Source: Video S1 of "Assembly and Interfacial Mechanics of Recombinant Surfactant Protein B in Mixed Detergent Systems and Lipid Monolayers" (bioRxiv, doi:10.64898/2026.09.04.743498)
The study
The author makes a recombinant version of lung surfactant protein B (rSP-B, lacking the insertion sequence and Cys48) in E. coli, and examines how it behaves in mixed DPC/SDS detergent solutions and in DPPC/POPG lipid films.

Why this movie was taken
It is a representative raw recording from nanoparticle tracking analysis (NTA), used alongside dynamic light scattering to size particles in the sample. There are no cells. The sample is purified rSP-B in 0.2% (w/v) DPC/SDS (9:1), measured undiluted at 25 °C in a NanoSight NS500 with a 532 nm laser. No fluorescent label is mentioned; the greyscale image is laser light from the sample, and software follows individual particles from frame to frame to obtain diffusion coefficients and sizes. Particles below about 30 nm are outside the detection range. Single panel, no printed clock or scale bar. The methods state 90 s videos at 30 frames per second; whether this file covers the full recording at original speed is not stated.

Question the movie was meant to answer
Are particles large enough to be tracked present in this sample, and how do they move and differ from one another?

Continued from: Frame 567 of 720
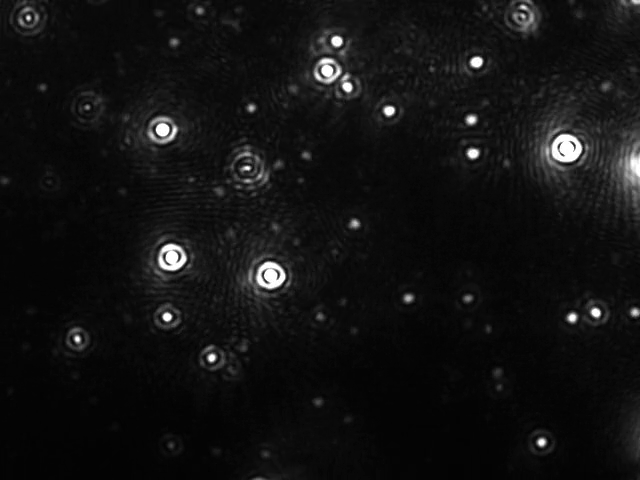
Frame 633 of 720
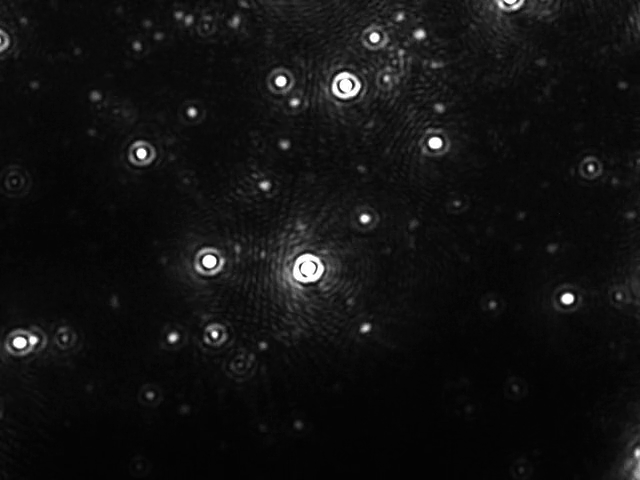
The particles are still diffusing independently, and the loose trio around the upper-central scatterer opens out by frame 578, showing that its closeness was not lasting attachment. A small particle likewise touches the bright lower-central scatterer's image at frame 589 and is clear again by 600, another encounter without capture. That scatterer and its left neighbour end shifted sideways by almost the same amount, but their spacing varies in between and the upper-left scatterer moves the other way, so shared flow remains a weak explanation.

The strong scatterer near the right edge drops, brightens and drops repeatedly while moving little, and the upper-left one nearly vanishes around frame 611 and recovers as a particle above it briefly flares. Rotation or pair interference fits such reversals better than disassembly or changing laser power. The far-left composite flares, then is reduced to faint rings by 622; because this persists to 633, movement in depth may contribute. A neighbour that enters from the edge stays bright, so the two should not be confused.

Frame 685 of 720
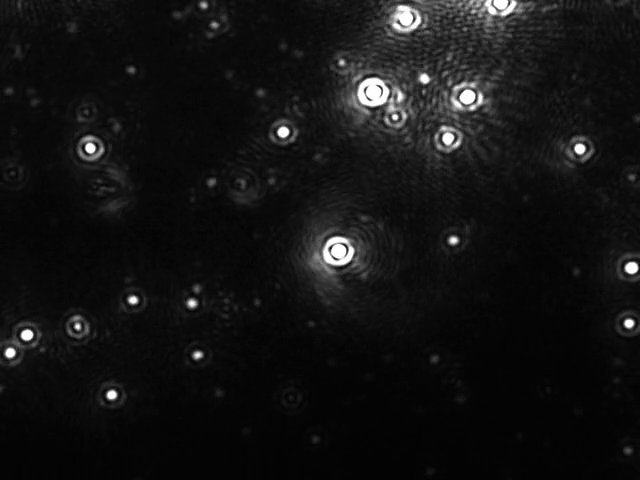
The particles continue to meet and part without visible capture. A dim particle above the upper-right scatterer brightens as it approaches, almost touches it at frame 650, swings around one side and lies clearly apart by 676. Both end as strong, separate scatterers, so any attraction was too weak or brief to hold them; its brightening probably reflects better-lit depth or orientation rather than growth.

A small particle also moves close to the lower-central scatterer by frame 668 and is not distinct by 685, but it fades while still clearly separate from it at 683, so loss of light or depth explains this without attachment. That scatterer drifts up and sideways while its left neighbour descends and dims. Their earlier matched displacement was therefore not lasting co-motion, as independent diffusion predicts.

At far left, two particles are wider apart at frame 650, then close again at an oblique angle. If these are the same two, rigid attachment is unlikely, though weak association remains possible. A strong scatterer entering above them falls to faint speckle within nine frames, without visible fragments.

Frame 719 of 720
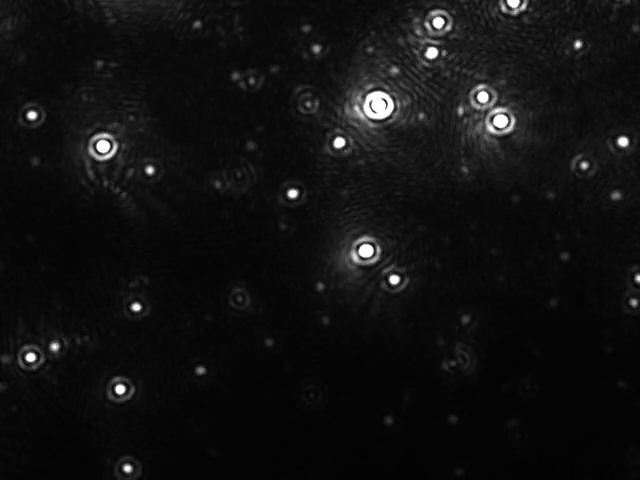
The particles end the recording still diffusing and still distinct, and even the closest lasting neighbours show no sign of attachment. A faint particle appears beside the lower-central scatterer at about frame 687, brightens within ten frames and stays nearby while both shift sideways. Their gap widens by about half by frame 703, then closes again by 719, and their separation jumps from frame to frame as freely as unattached particles would allow. Chance proximity is therefore enough, though very weak attraction cannot be excluded over so short a time. It is not the neighbour lost at frame 685: a faint particle returns near that one's place, on the other side.

Near the right edge, a scatterer saturates and then fades by 719, while the ringed particle left of centre flares at 691, again by about 711, and drops back to faint rings in the same place. Rotation, pair interference or depth explains these changes without disassembly.

Across the movie, trackable particles are plainly present and differ in scattering and mobility, with no convincing growth or fusion. Without a label, their rSP-B content remains unresolved, and individual micelles lie below detection.

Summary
RSP-B is held in solution by DPC/SDS micelles that are too small to be tracked, so the movie shows only the sample's larger scatterers. Dozens were present from frame 1. If playback is at the recorded 30 frames per second, these 720 frames span about 24 s, only part of a 90 s recording.

The particles diffused mostly independently. A shared drift is detectable when all tracks are averaged, but it is about one-twentieth of the typical step. Gradual changes in scattering fit movement through the lit depth. Many changes were too abrupt for that: ringed, out-of-focus particles switched on and off within two to four frames with little change in ring spacing (low in the field, frames 1-31 and 355-373; left of centre, 487-489), so orientation or interference is likelier. The lower-left scatterer showed paired lobes that turned and flared while moving much less than its neighbours (frames 47-285). It spread into several spots by frame 329, and the far-left composite followed later (frames 373-567) lies where that group had been, so it is probably the same object.

One composite scatterer did not diffuse: it ran from the lower-right edge to right of centre (frames 313-335), then drifted back. Repeated encounters ended in separation (frames 207-215, 392-429, 442-456, 589-600 and 650-676). No growth or fusion was convincing.

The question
The movie answers this partly. It clearly shows that trackable particles are present: separate scatterers are visible in every frame shown, including 1, 105, 245, 429 and 719.

Their motion is mainly Brownian, since neighbours shift by different amounts in different directions (frames 1-31 and 71-105). Mobility differs about threefold in mean-square step among long-tracked particles, more than chance allows, and the lower-left composite moved several times less again. Brightness predicts mobility only weakly: the brightest tenth moved somewhat less than the rest. This is expected because scattering rises so steeply with size, and also changes with depth, rotation and interference.

Exact sizes need software tracks and this file's own spatial scale. With the roughly 0.17 µm pixel reported for this type of instrument (PMC5543194) and 30 frames per second, the typical motion would correspond to about 0.15 µm and the slow composite to roughly 0.5-1.5 µm. Composition is not shown, and everything below about 30 nm is unseen.

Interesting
1. A composite scatterer turned and flickered while staying together (lower left, frames 47-285; far left, probably the same one, 373-567) and diffused about three to ten times more slowly than typical particles. It could be an irregular or loosely bound cluster, held without Cys48; SP-B lacking Cys48 has been suggested to associate non-covalently (PMC12027065). I am fairly sure it is large and held together for long periods, but not of what binds it. Cryo-EM, depolarised light scattering and dilution could test this.

2. Close encounters seldom led to capture, and the last candidate pair (frames 687-719) moved as freely as unattached particles. Surface charge from SDS could resist sticking, though many particles may simply have passed at different depths. I am fairly sure of the separations but unsure of the cause. Three-dimensional tracking, zeta potential and changes in salt or the DPC/SDS ratio would help.

3. One large composite made a straight run with steps up to about five times the typical one (frames 313-335), then reversed, while nearby particles did not follow. I am sure the motion was directed, but not whether local flow, heating or the laser drove it. Tracks like this would be mis-sized unless excluded. Repeating at lower laser power and with a rested chamber could test this.

4. Scatterers far larger than expected micelles persisted throughout. They could be a minor population of rSP-B assemblies, detergent-rich aggregates or contaminants. I am sure they exist but cannot say what they contain. Filtered detergent without protein, labelled rSP-B with two-channel tracking, and protease treatment could distinguish these. Because scattering favours large particles, their mass fraction should be measured separately, for example by analytical ultracentrifugation.

